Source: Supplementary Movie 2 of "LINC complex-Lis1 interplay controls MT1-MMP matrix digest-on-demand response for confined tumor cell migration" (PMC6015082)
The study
The authors film human cancer cells (MDA-MB-231 breast carcinoma and HT-1080 fibrosarcoma) moving through 3D type I collagen gels of controlled pore size. They ask how confinement, nuclear stiffness and the link between nucleus and centrosome relate to the collagen-degrading surface protease MT1-MMP and to the intracellular endosomes that store it.

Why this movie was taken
It shows the large-pore gel condition, made by polymerizing the collagen at 20°C; the comparison is a small-pore gel polymerized at 37°C. The cells are MDA-MB-231, with no knockdown or drug mentioned. Red is MT1-MMP-mCherry, marking MT1-MMP-positive endosomes; green is H2B-GFP, marking the nucleus; blue is fluorescent collagen I fibrils. Single panel, confocal spinning-disk microscopy. The stated interval is 5 min; the printed clock (h:min) runs from 00:00 to about 10:02. Scale bar 10 µm.

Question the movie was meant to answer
In a large-pore collagen gel, how are MT1-MMP endosomes distributed around the nucleus, relative to the direction in which the nucleus moves, over time?

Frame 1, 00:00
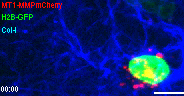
This breast carcinoma cell is embedded in a collagen I network that it must squeeze through or cut. The nucleus is its largest and stiffest organelle, so gaps smaller than the nucleus limit migration. MT1-MMP, a membrane-anchored protease, cleaves collagen fibrils at the cell surface. In other work, much of it is internalized into late endosomes, which microtubule motors carry around the cell and which can return the enzyme to the plasma membrane. The centrosome organizes those tracks and is coupled to the nucleus through the LINC complex, so nuclear position and protease supply could be linked. The movie tests whether this store takes up a particular side of the moving nucleus when pores are large.

At the start, the H2B-labelled nucleus is a smooth oval about 13 µm long with no constriction, suggesting little squeezing. MT1-MMP endosomes hug it unevenly: many lie along its lower flank and left end, with a large one at the upper right. Signal overlapping the chromatin probably comes from endosomes above or below the nucleus. Collagen is dense against the nucleus's right side, while thick bundles separate more open spaces to the left. A single frame gives no direction of travel, so front and rear cannot yet be assigned.

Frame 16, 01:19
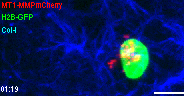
The nucleus advances, slips back and turns, and its MT1-MMP store changes sides. In the first 25-30 min it moves about 6 µm away from the dense collagen and toward the looser network, with most endosomes trailing beneath it. From 00:31 to 00:57 it then drops back about 5 µm; the endosomes stay beneath it until about 00:48, so the side that trailed briefly leads. By 01:03 they have regrouped on the side facing the star-shaped collagen knot, and the nucleus climbs about 5 µm again by 01:19 with them on or over that side. The net shift is about 6 µm, and the long axis swings from roughly horizontal to nearly vertical. A fixed leading position is therefore not supported: reversal of the nucleus alone can turn a rear store into a front one.

At 01:03 the nucleus is indented beside the cluster, then regains a smooth oval. The cluster may surround the centrosome, which, with its microtubules, could press on the nucleus and help turn it, but neither is labelled. The knot's fibres gather and shift between collagen images, which are renewed only about every 20 min; cell traction is the likely cause, though focal drift may contribute. The dark space left behind the nucleus does not by itself show proteolysis.

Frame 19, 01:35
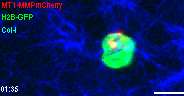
The nucleus speeds up with its MT1-MMP store mostly in the leading half. It advances about 6 µm in 16 min, up and toward the collagen knot, with most of that distance covered after 01:25. Endosomes occupy its upper part, including a group capping the upper edge, while its lower, trailing part is nearly free of them. This continues the front bias seen during the climb to 01:19 and contrasts with the rear store of the first advance. The separate cluster ahead of the nucleus is lost by 01:25; it may have rejoined the others or left focus.

The nucleus shortens from about 13 to 12 µm and broadens from 9 to 11 µm, then develops a notch on its left side, continuous with a dim oblique band across the chromatin. In the latest collagen image, taken at 01:25, fibres reach this level on both flanks, so a strand crossing above or below may be pressing a groove into it; cytoskeletal pressure or an existing fold could look similar. Large pores therefore need not eliminate local nuclear deformation. No fibre cleavage is evident, but the fibres are seen too rarely here to follow one being cut.

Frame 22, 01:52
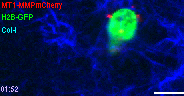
The nucleus seems to be squeezing through a tight spot and then springing free, with MT1-MMP endosomes mostly ahead of or alongside its leading half. Until 01:46 it makes only about 2 µm, mostly sideways. Instead, its left notch deepens, separating a front lobe about 7 µm wide from a broader rear lobe, which supports a real mechanical constraint at this site. Endosomes gather at the front lobe's tip, with fainter signal farther ahead.

By 01:52 the front has jumped about 8 µm and the main body is oval again, trailing a dim chromatin tail back to crossing fibres. That tail is probably a thin or out-of-focus part still held there. Slow deformation followed by rapid recoil suggests stored elastic strain, as in fibrosarcoma cells in collagen, whose nuclei make brief speed peaks as they round up after a narrow pore (PMC6627020). Forward pulling or rear contraction could supply the force.

Endosomes now flank the leading half, as if the nucleus caught up with them, though some signal lies over its rear. Proteolysis could have opened the gap, but so could fibre bending; the last collagen image dates from 01:46, just before the jump, so what the fibres did during release is not recorded.

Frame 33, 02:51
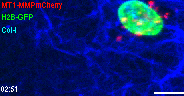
The nucleus completes its release and settles into a wider space, where its MT1-MMP store no longer keeps to one side. By 02:01 the chromatin tail is gone and the body has moved roughly 4 µm farther up, now broad and smooth. That fits elastic recovery once the held rear slips free, though a change in focal plane could add to the apparent widening.

Travel then slows and turns: over the next 50 min the nucleus shifts only about 4 µm toward the dense collagen on the right, lengthening into an oval of roughly 16 by 10 µm tilted along its new course.

At 02:01 endosomes lie at its lower, trailing edge, though its front is cropped. At 02:13 and 02:19 many overlie it; by 02:51 some sit ahead at the upper right, others at the lower-left rear, one detached. This dispersal weakens the front bias seen during the squeeze, and suggests, tentatively, that frontal clustering accompanies confinement. The left knot's loop fades by 02:30, perhaps through focal drift; no cut is resolved.

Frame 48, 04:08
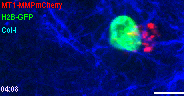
The nucleus reverses, and its MT1-MMP store ends up behind it. Until 03:17 it creeps about 2-3 µm farther right with endosomes gathering on that leading side. It then retreats down and left, covering roughly 8-9 µm between 03:33 and 04:08. Endosomes stay on its right, so the same side changes from front to rear; by 04:08 most lie just beyond that edge, having travelled along.

During the retreat the right side hollows, making the nucleus kidney-shaped by 03:53, with endosomes in and beside the concavity; by 04:08 it is compact, about 10 by 12 µm. As at 01:03, this could reflect a centrosome and its microtubules pressing there, though tilt might mimic it. With no cell outline, whole-cell reversal and nuclear recoil within the cell cannot be separated.

Strong clustering here without evident fibre constriction weakens my link between clustering and confinement. Between the collagen images of 03:33 and 03:53 the fibres shift 1-2 µm to the right, against the nuclear motion, so field drift does not explain the retreat. No fibre cut is resolved, though fibres are imaged only about every 20 min.

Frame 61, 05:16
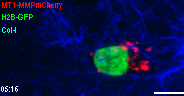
The nucleus squeezes through another tight spot as it continues down and left, this time with most of its MT1-MMP store behind it. It barely moves until 04:18, then elongates and by 04:43 is an hourglass, its right side meeting a collagen strand near the waist. By 04:55 the leading lobe has enlarged while the trailing lobe has shrunk to a knob, as if chromatin were passing through. By 05:05 it is rounded again, and it then nearly stops, about 10 µm from its 04:08 position. Such recovery fits elastic release from a fibre constriction, though tilt or cytoskeletal squeezing could contribute.

A few endosomes sit at the leading lower edge from 04:18 to 04:43, but the main cluster stays on the right and upper right, lags, then moves down beside the nucleus by 05:16. The store is probably drawn along with the rear cytoplasm. This further weakens my link between confinement and frontal clustering. A few frontal endosomes might still supply protease, but no fibre cut is resolved.

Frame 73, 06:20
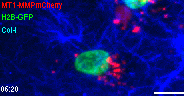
The nucleus keeps moving left toward sparser collagen, with its main MT1-MMP store in tow. It covers barely 1 µm until 05:37, then about 5 µm at a fairly steady pace, narrowing from a rounded body to an oval roughly 11 by 8.5 µm aligned with travel. No waist forms, so this stretch probably involves mild pulling or squeezing rather than a tight pore.

The trailing endosomes draw together from a loose spread into a compact group against the nuclear rear. Their sustained following supports the rear-store reading, perhaps through a centrosome behind the nucleus, though it is unlabelled. A small minority stays forward: one at the upper-left edge and, by 06:20, two about 6-7 µm ahead, probably in a leading protrusion.

A brightly labelled neighbouring nucleus enters at the top by 06:13. Some of its endosomes are already in view at 06:08, and at 06:13 a diffuse MT1-MMP-positive body about 5 µm across lies on the inward-facing side of that nucleus, probably a large vesicle or a piece of protruding cell. Some of that cell's store therefore precedes its nucleus into the field. The forked strand first appears in the collagen image of 05:58, and could have formed or come into focus at any time in the preceding 20 min.

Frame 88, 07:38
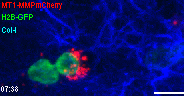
The nucleus meets its tightest spot so far and threads through it, with most of its MT1-MMP store behind the constriction. It travels about 6-7 µm left by 07:02, rounding up, then pauses. At 07:13 a small bud appears at its leading edge, and by 07:23 this is a front lobe about 7 µm wide. By 07:38 that lobe is about 10 µm long while the rear lobe shrinks from roughly 9 to 7.5 µm. The waist, 4-5 µm wide, hardly moves while the front lobe grows from about a tenth to over half of the nuclear area, so chromatin is probably flowing through a fixed gap rather than dividing, though no encircling fibre is resolved. Frontal pulling or rear contraction could drive it.

The endosomes overlie the rear half during the pause, then form a crescent cupping the rear lobe; only a few dim ones lie beside or ahead of the front. Confinement therefore does not require frontal clustering, and deformation may suffice for passage here, although sparse frontal protease cannot be excluded.

The bright neighbouring nucleus reaches deepest into view at 06:46-06:56, its tip meeting the diffuse MT1-MMP body, then withdraws and is gone by 07:28. A third, much dimmer nucleus enters beside the dense collagen at the far side from about 06:36 and stays there.

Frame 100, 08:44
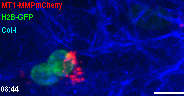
The nucleus fails to complete its passage and partly slips back, while its MT1-MMP store stays behind it. Until 08:00 it holds the hourglass shape, with a front lobe of 10-11 µm and a rear lobe of about 7.5 µm. By 08:11 both lobes measure nearly 9 µm, and by 08:44 they are joined across a broader waist, about 6.5-7 µm instead of 5. The front lobe's share of the nuclear area falls from about 60% to 45% while the rear lobe regains area, so chromatin has probably flowed back. My earlier reading of one-way passage was therefore premature. Pulling or rear squeezing may have weakened, letting elastic chromatin return, or the gap may have widened; tilt could exaggerate the change.

The endosomes still cup the rear lobe, becoming a compact upper group and a looser lower one. Only a few dim ones remain ahead, so prolonged stalling does not recruit the store forward. No fibre cut is resolved, though fibres are imaged only about every 20 min.

The dim third nucleus backs toward the field edge at 08:07-08:11, then returns higher up by 08:17 and travels along the upper side of the thick collagen strand, covering several micrometres by 08:44. This is a migrating cell, distinct from the bright neighbour that withdrew earlier.

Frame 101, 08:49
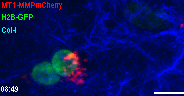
The nucleus is still caught at the tight spot, and its waist narrows again, from about 6.5 to 5.5 µm. In 5 min the rear lobe draws back about 1 µm, while the front lobe hardly shifts, so the nucleus as a whole lengthens slightly. The two rounded lobes, roughly 8-9 µm each, keep their sizes, which means chromatin is being stretched across the gap rather than moved through it. The constraint is therefore probably still there. Opposing pulls from the front and rear of the cell could do this, although a small tilt could also reveal a cleft that overlapping lobes had hidden.

The MT1-MMP endosomes shift back with the rear lobe, still overlying and cupping its trailing side, which supports their mechanical or cytoskeletal coupling to it. Only a faint few remain ahead of the front lobe, and no fibre cut is resolved. The dim third nucleus moves less than 1 µm farther along the strand below it.

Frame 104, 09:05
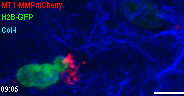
The nucleus pushes forward again, and most of its chromatin is now through the tight spot, so the slip back I described at 08:44 was temporary. It barely advances until 08:55. By 09:05 the front edge has gone about 5 µm left, mostly in the last 5-10 min, and the leading body is about 14 µm long, while the rear lobe shrinks from roughly 8.5 to 5 µm. The leading part now holds nearly 90% of the nuclear area, up from about 45%. The acceleration fits a barrier that eases as less nucleus remains behind. The neck ends near its starting position, total nuclear area barely changes, and the dim third nucleus stays equally sharp, which favours real transfer through a fixed gap over refocusing. A shallow shoulder in the leading body may be chromatin that has just passed or the older cleft carried forward.

The main MT1-MMP store stays behind, advancing only about 1-2 µm, so the rear lobe partly slides out from beneath it. A faint few keep pace ahead of the front. Frontal pulling and rear contraction both remain possible; no new collagen image was taken during this stretch, so fibre cutting cannot be judged.

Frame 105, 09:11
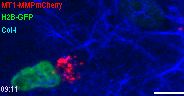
The nucleus completes its passage: the last chromatin held at the tight spot joins the main body, and the hourglass collapses into one mass. In about 6 min the rear lobe and its neck disappear, leaving a broad, blunt rear with only a bump on its upper side. The front edge advances just 2 µm, while the upper rear edge comes forward about 5 µm, so the rear catches up faster than the front leads. That fits elastic recoil once the trailing lobe slips free, perhaps helped by rear contraction; in fibrosarcoma cells in collagen, nuclear rounding likewise coincides with a burst of speed (PMC6627020). Total nuclear area falls by less than a tenth, and the dim third nucleus keeps its outline, so a plane change probably does not hide a large remnant.

The MT1-MMP store does not spring forward with the chromatin. Its brightest upper group comes forward about 2 µm, but most endosomes remain behind, with a gap opening at the upper rear and one at the nuclear edge. Their coupling to the nucleus is therefore probably compliant. The faint frontal endosomes are no longer clear, and no fibre cut is resolved.

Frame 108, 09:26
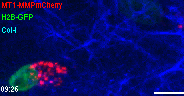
The MT1-MMP store now catches up with the freed nucleus, probably as the cell's rear is drawn in. The nuclear front stays within about 1 µm of where it was, while the rear edge closes in by roughly 7 µm, about half of that after 09:22. The nucleus shortens from about 16 to 10 µm without widening, and its visible area falls by about half, from roughly 105 to 55 µm². It is therefore probably not just recoiling: its rear part is likely tilting or moving out of the imaged slice. The dim third nucleus stays equally sharp, which argues that the cell is moving in depth rather than the focus jumping. Elastic recovery or actomyosin contraction at the rear could still contribute.

The endosomes trail across a gap until 09:22, when a small group reaches the upper rear edge. By 09:26 they form an arc against and partly over the nuclear rear, their centre having moved about 6 µm forward. This delayed catch-up supports compliant coupling, though motor transport could contribute. None is clear ahead of the nucleus, so the store remains rearward after release. Some endosomes overlap collagen signal, possibly internalized fragments, but overlying fibrils or bleed-through could explain it, especially as the collagen image dates from 09:11.

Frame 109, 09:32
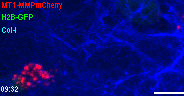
The MT1-MMP store surges forward into the space the nucleus held 6 min earlier, while the nucleus itself almost leaves the imaged slice. The endosome cluster moves about 5 µm left and slightly down, staying a coherent group with a few dim stragglers behind. This fits rear cytoplasm being drawn along, probably by actomyosin contraction, and continues the delayed catch-up seen since release. Only a faint H2B haze remains at the cluster's lower-left edge, so the nucleus has probably moved above or below this plane, continuing its loss of visible area, and perhaps also left toward the field edge. A leftward shift matching the endosomes' would still have left much of it in view.

The dim third nucleus keeps its place and sharpness across this step, so a jump of focus is unlikely to explain the disappearance. Some of the endosomes now seen may lie over or under the nucleus. Rearward placement relative to travel is therefore still likely, but can no longer be measured. No fibre cut is resolved.

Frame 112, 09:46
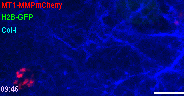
The remaining MT1-MMP store draws in and thins out after the nucleus has gone. The trailing edge of the endosome cluster advances about 6-7 µm in 14 min, slowing as it goes, while its leading edge hardly moves. The store therefore shrinks from roughly 13 to 7 µm across, its centre shifts about 3-4 µm left, and the area it covers falls by about two-thirds. Rear actomyosin contraction, with microtubule transport toward a centrosome, could produce this gathering, though neither is labelled; trailing endosomes leaving the slice would shorten the cluster in the same way.

Fewer endosomes remain by 09:42, and the last faint H2B haze fades. The dim third nucleus stays as sharp as before, so the cell has more likely moved out of the slice than been lost to refocusing; the loss does not show that MT1-MMP was secreted or degraded. The endosomes now partly ring a space without chromatin signal, so it cannot be called the nucleus. The store's late arrival still fits rearward placement, without proving it. No fibre cut is resolved.

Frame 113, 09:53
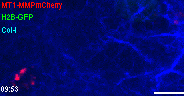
The visible remainder of the MT1-MMP store mostly stays put while less of it is seen. The trailing endosomes hold within about 1 µm of their 09:46 position, so the inward movement of the rear has paused or finished. Two bright groups persist along the upper-left side and now stand more clearly apart, while the lower group fades to a few dim spots. These endosomes have probably followed the nucleus out of the slice, or moved along microtubules; the dim third nucleus is nearly unchanged, so a large focal shift is unlikely, and the loss is not evidence of secretion.

The collagen image renewed at 09:53 shows several fine fibres in the middle of the field fainter than at 09:32, while a neighbouring strand stands out more sharply. This lies well away from the endosomes and spans about 20 min, so slow movement of the gel in depth is more likely than proteolysis at this moment. With no H2B signal beside the store, front and rear still cannot be assigned.

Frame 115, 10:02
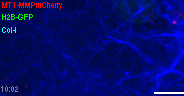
The cell now takes nearly all of its remaining MT1-MMP store out of the imaged slice. By 09:58 the two bright endosome groups have dimmed and drawn together, from about 3 to 1.5 µm apart, and the trailing spots have shifted roughly 2 µm left, so the rear's pause at 09:53 was brief. By 10:02 only a few dim spots remain. The dim third nucleus keeps its place and sharpness, so movement of the cytoplasm in depth is more likely than refocusing. Fusion with the plasma membrane is a less likely cause of such coordinated loss, and no cut fibre is resolved.

Over the whole movie, MT1-MMP endosomes have no fixed side: they trail the first advance, lead during the early squeeze, then trail from the reversal near 03:33, including through the tightest passage. This suggests that front placement is not required for nuclear passage in this large-pore gel, though one tracked cell cannot establish a rule.

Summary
An invading cell must move its stiff nucleus through collagen gaps, either by deforming it or by cutting fibres with MT1-MMP, which is stored in endosomes that microtubule motors can carry. Here one nucleus advances in bursts. It moves about 6 µm, slips back about 5 µm by 00:57, turns and climbs again, then notches at 01:35–01:46 and springs forward by 01:52, with endosomes mostly at or beside its front. By 02:51 it is a smooth oval with endosomes on several sides. From 03:33 it reverses, so endosomes gathered at its former front become rearward. It narrows to an hourglass at 04:43, recovers by 05:05, then meets its tightest spot from 07:13. There chromatin partly flows back around 08:11–08:44 and gets through by 09:11, with the store behind. The endosomes catch up by 09:26 as the nucleus starts to leave the slice, and the tracked cell has almost left view by 10:02. Elastic chromatin, pulled from the front or squeezed from behind, probably accounts for this rhythm. No fibre cut is resolved, but the collagen is imaged only about every 20 min, so a cut could be missed.

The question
In this large-pore gel, MT1-MMP endosomes have no permanently fixed side but mostly lie behind the moving nucleus. They trail the first advance, lead or flank the front at 01:14–01:52, scatter around it at 02:51, and trail by about 3–9 µm from the reversal at 03:33 until the nucleus is lost after 09:26. The clearest frames are 08:44, where they cup the rear lobe with only a few dim spots ahead, and 09:26, where they form an arc behind the nucleus. In the paper's small-pore companion movie, one tracked cell keeps its endosomes about 6–12 µm ahead of the nuclear centre, and when it reverses they trail for up to about 1.5 h before leading again; here no such return to the front follows the 03:33 reversal. That fits loss of front polarity in permissive pores. With one tracked cell per movie and no cell outline, pore size cannot be proved to set the distribution.

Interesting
1. The nucleus becomes an hourglass even in large pores (04:43, 07:23–09:05). Local gaps may vary widely, and squeezing may suffice without the store in front. I am fairly sure of the deformation, less of its cause. Test: frequent 3D imaging of collagen with lamin, with MT1-MMP inhibited.

2. The endosomes lag when the nucleus springs free at 09:11, then catch up by 09:26. Their link to the nucleus may be compliant, with rear contraction carrying them forward. I am moderately sure of the lag, unsure of the mechanism, since the nucleus is also leaving the slice. Test: label myosin and the plasma membrane, then disrupt LINC, dynein or myosin II separately.

3. The nucleus is indented beside the endosome cluster at 01:03 and 03:53. A centrosome and its microtubules could press there and organize the store, even as the nucleus reverses. This is tentative, since tilt could mimic it. Test: label centrosome and microtubules in 3D, then ablate the centrosome or depolymerize microtubules.

